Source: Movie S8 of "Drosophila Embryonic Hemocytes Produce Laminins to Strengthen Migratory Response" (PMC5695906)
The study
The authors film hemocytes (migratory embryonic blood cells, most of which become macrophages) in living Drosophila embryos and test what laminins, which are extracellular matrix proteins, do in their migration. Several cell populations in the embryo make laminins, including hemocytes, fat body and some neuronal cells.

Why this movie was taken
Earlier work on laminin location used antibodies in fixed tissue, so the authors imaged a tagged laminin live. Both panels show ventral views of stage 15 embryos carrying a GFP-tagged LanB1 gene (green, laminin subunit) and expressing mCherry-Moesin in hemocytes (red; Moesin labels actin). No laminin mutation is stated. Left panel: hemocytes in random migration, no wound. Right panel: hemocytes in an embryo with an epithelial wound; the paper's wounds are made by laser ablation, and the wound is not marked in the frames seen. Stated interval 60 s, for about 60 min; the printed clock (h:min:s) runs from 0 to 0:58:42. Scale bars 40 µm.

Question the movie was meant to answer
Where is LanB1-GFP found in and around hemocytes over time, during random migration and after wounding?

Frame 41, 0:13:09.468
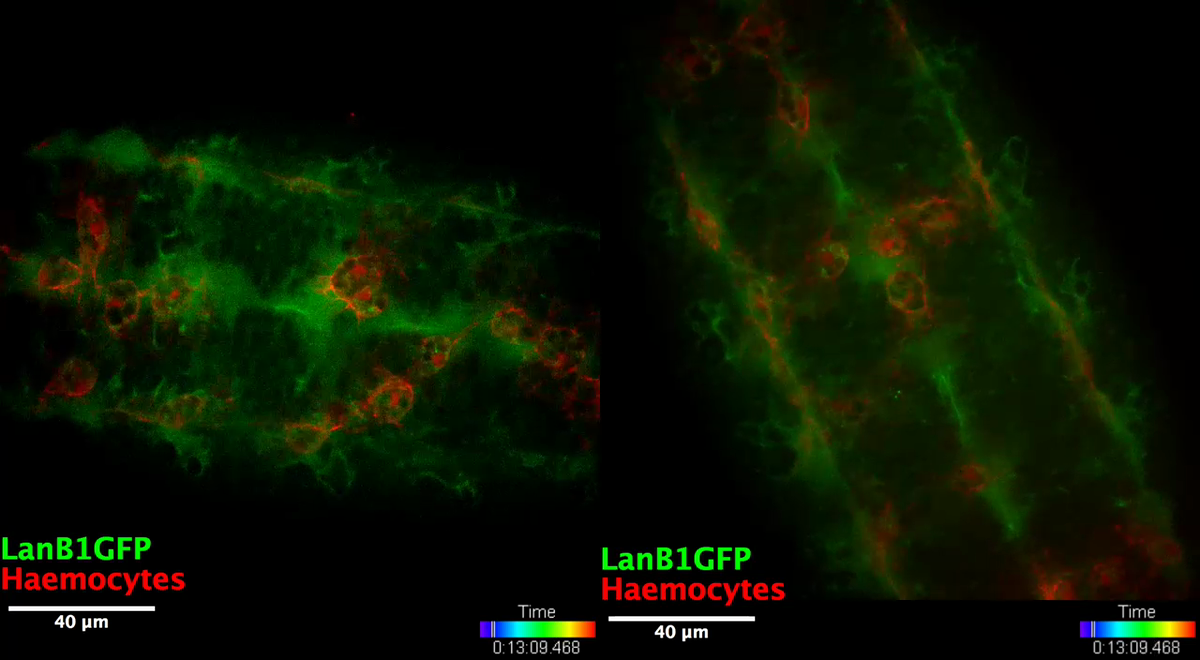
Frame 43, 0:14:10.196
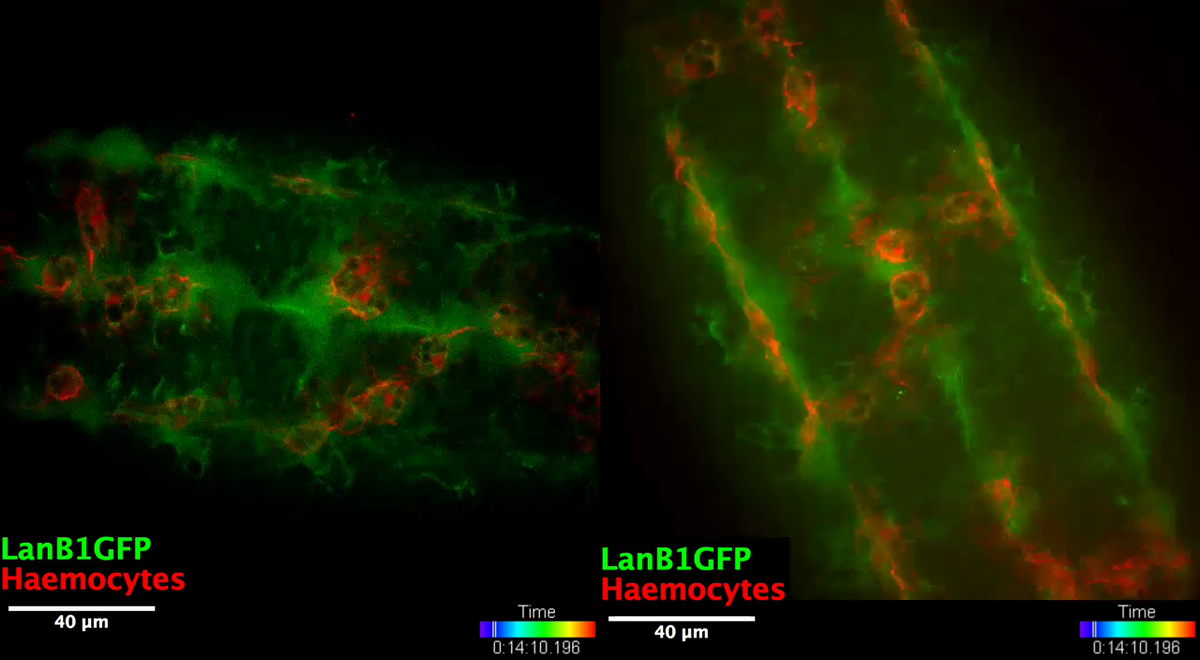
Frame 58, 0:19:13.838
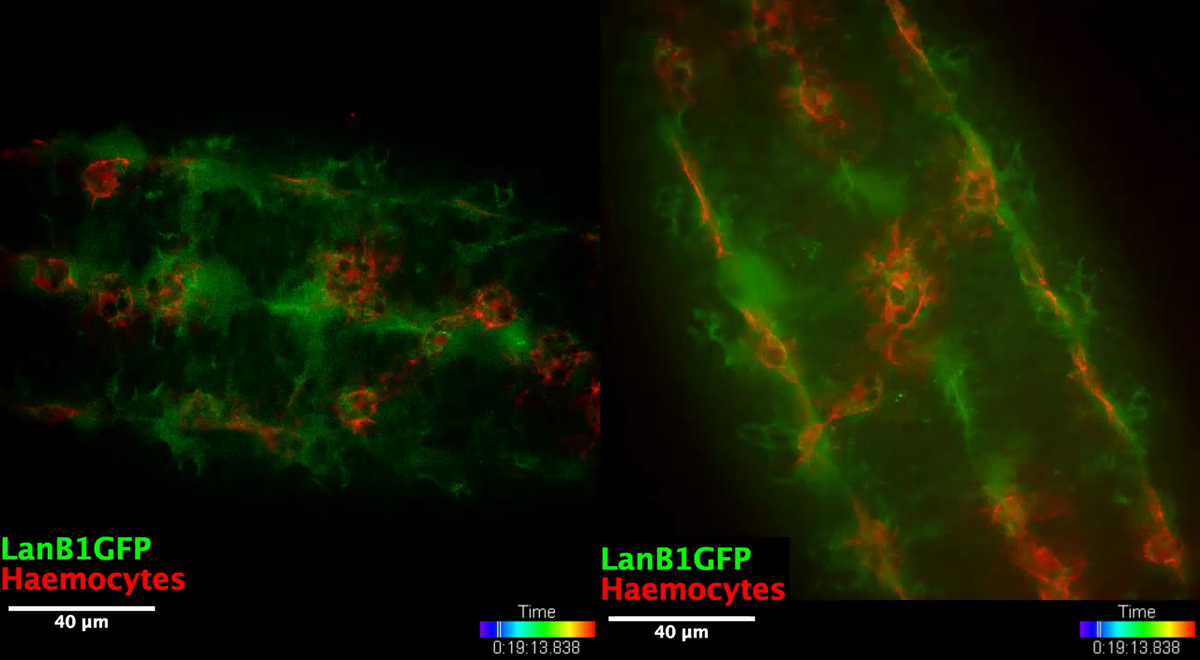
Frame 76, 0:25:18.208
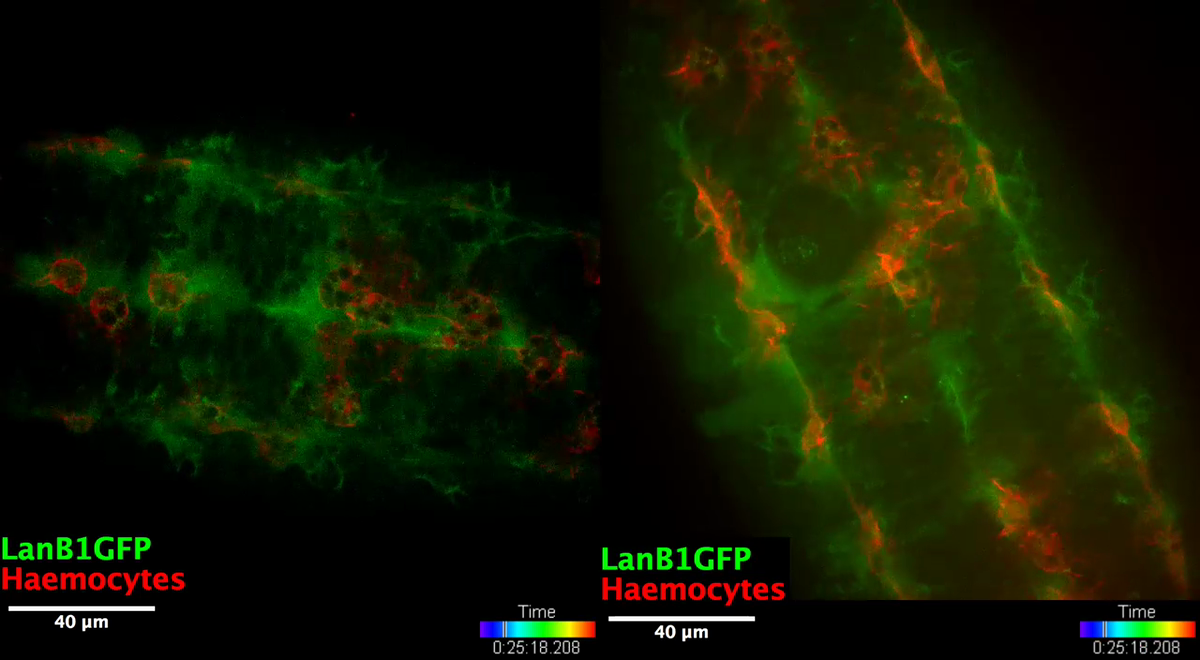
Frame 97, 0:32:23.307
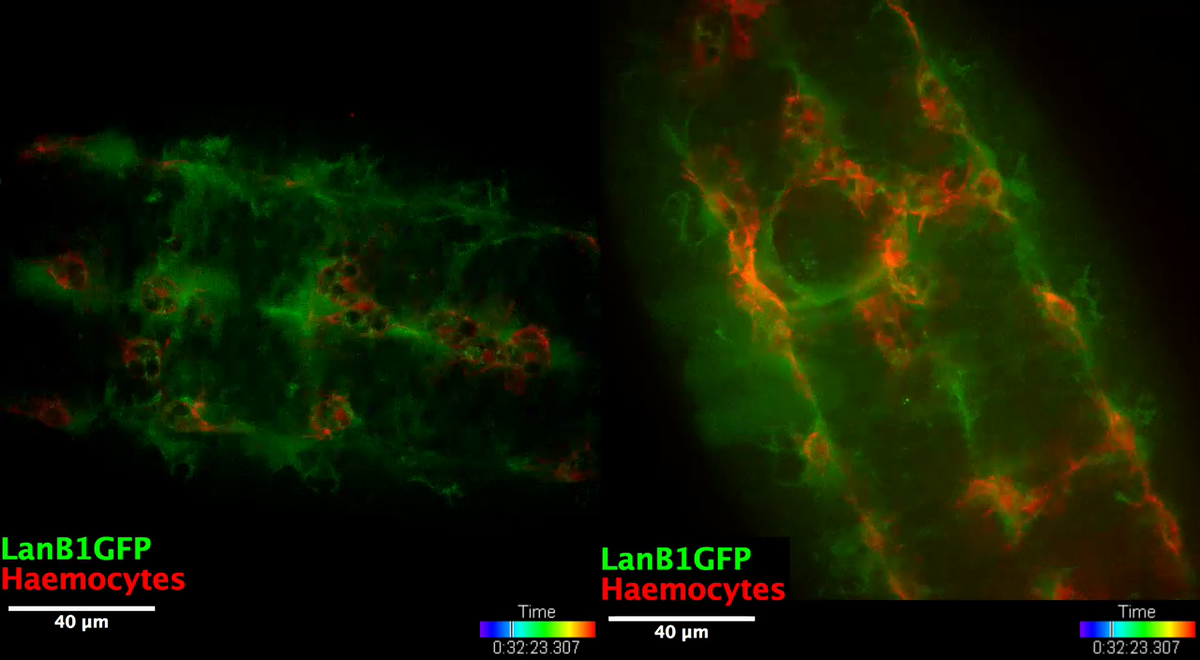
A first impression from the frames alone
The laminin hole forms over minutes, not at the moment of wounding, and becomes almost circular. Seen: just after the probable ablation (frames 43-60) there is no sharp laminin edge. A curved posterior band is clear by frames 65-70, and a thin arc continues along the near-lateral side by frames 80-90, giving a smooth, near-circular LanB1-poor zone. The free end of the anterior midline strand shifts away over the same period. Established: tissue recoil after laser ablation is usually mostly over within seconds to a few minutes. Inference: a slower process may displace the matrix, such as swelling or bulging of damaged tissue, delayed tearing of a tensioned sheet, or proteolysis with bunching at the edge. The smooth outline fits a pressurised body pushing matrix aside. Slow drift in focal depth is the main rival.

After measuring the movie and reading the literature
Laminin edge around embryo wound sharpens over minutes
In the one wounded fly embryo filmed, laminin signal falls at the injured spot within about three minutes of the first image after wounding, and a crisp, nearly round laminin rim then sharpens over roughly ten to fifteen more minutes; what makes the rim is untested.

The evidence is one wound in one embryo, and none of the experiments that would establish a cause can be done on this file. The first reader saw a laminin hole appear gradually and become round, and suggested slow displacement of matrix, perhaps by swelling.

The gradual appearance combines two events. Ablation lies between frames 42 and 43, where a hemocyte becomes debris and brightness and sharpness are reset. Signal in the future disc then falls from 75 to 51 in about three minutes while distant tissue changes little. Outward motion is greatest in the first four minutes, and the broken midline tip moves about 4 um and stops by frame 61. This fits ordinary retraction after cutting, although the delay after the laser is unknown. The hole is shallow: the area was already laminin-poor, and it ends only 10-17% below distant tissue.

The rim comes later. At the posterior side it rises from 1.03 to 1.84 times distant tissue between frames 49 and 97, the thin near-lateral arc sharpens around frames 76-97, and the outline becomes more circular, chiefly after frame 85. Its parts move differently: the south-east side keeps shifting outward, the western side later moves in. That does not suit uniform inflation, but neither does it suit a simply closing ring.

Whole-field focus drift is disfavoured because distant tissue keeps its sharpness. A local depth change is not excluded, and the debris inside the disc sharpens over the same minutes. Video refreshes exaggerate the step at frame 61. Hemocytes are absent from the posterior arc while it first brightens, but lie against the south-east rim throughout and reach the north-west arc as it sharpens, so deposition by them may contribute.

My preferred but untested reading is quick retraction followed by bunching and rounding of the margin by the epidermal contractile cable. In published embryo wounds actin reaches the edge by 5 min and a cable surrounds most of it by 15 min (PMC4876545). Nothing here labels the epidermis, and late inward movement coincides with hemocyte arrival.

The source paper cites this movie only for laminin puncta inside hemocytes. Figure 3 has no wound, and Figure S4 shows wounds without laminin. I found no open paper describing such a rim, so the description may be new, but it is ordinary in kind. Depth stacks with myosin and collagen IV markers in several wounds would decide it.

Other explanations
Local change in depth, bringing an existing edge into the viewed plane: about 0.3. FOR: debris inside the disc also sharpens (0.023 at frame 55, 0.042 at 85, 0.050 at 91); blurred patches resolve into lines; flank tissue loses sharpness (0.042 to 0.023). AGAINST whole-field drift only: distant sharpness is nearly flat over frames 46-88 (~0.027-0.031 at both sites).
Pressurised or swelling body (first reader): about 0.12. FOR: smooth outline, displaced midline tip, continued outward SSE motion. AGAINST: W side moves inward and displacement is front-loaded. Not excluded.
Laminin laid down by hemocytes: about 0.1 as main cause. AGAINST: at the S arc red is at disc level through frame 73 (about 30-32, 35 against 31.5 at 61) while rim laminin is 1.4 times distant tissue; W edge gradient rises at 79-85 with red still ~30. FOR: SSE rim lies beside strong red throughout (53-82), and NW red rises with the arc (29, 34, 38, 49 at frames 73, 79, 85, 91). The paper reports deposition around hemocytes 2 min after bleaching.
Proteolysis or delayed tearing: about 0.05. Slow fall in the disc (51.0 to 46.5) fits but so do bleaching and motion. Baseline matrix half-life of hours (PMC7332994) does not rule out wound-induced proteolysis.

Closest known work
Nearest opened: PMC4876545 (passages), live actin in laser wounds of the fly embryo epidermis. Same tissue type and 5-15 min timing; no laminin in the passages read. What is left as new is only the description of a laminin rim around one wound.
PMC7332994 (passages): embryonic matrix half-life ~7-10 h; no wound experiment in the passages returned. PMC10390342 (word search): matrix stress and flow around the embryonic nerve cord; no matrix cutting in the passages returned. PMC5714436 (word search): wound terms only in references. PMC13326535 (passages): review, wound basement membrane proteolysis and rebuilding. Not opened: PMC12637571 (tagged zebrafish laminin), PMC3629559, PMC3994776 (fly embryo wounds).

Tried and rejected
Template circle search locked onto the lateral line before frame 58, so not used for growth. Circle-fit radius is uninformative (~16 um even before wounding) and angular coverage unspecific (0.83 before wounding, 0.53 just after, 1.00 later). N and E edge positions jump by several um and are not relied on. Tracking the midline laminin mass was inconclusive, so where it went is unknown. Signal within 65 px is flat at 54-57 over frames 61-88, then 59-60 at 94-100; one plane cannot show conservation. W edge gradient falls back from 0.135 to 0.060 between frames 97 and 103, so the thin arc is transient. Searches found no direct match, covering titles and abstracts of open papers only.

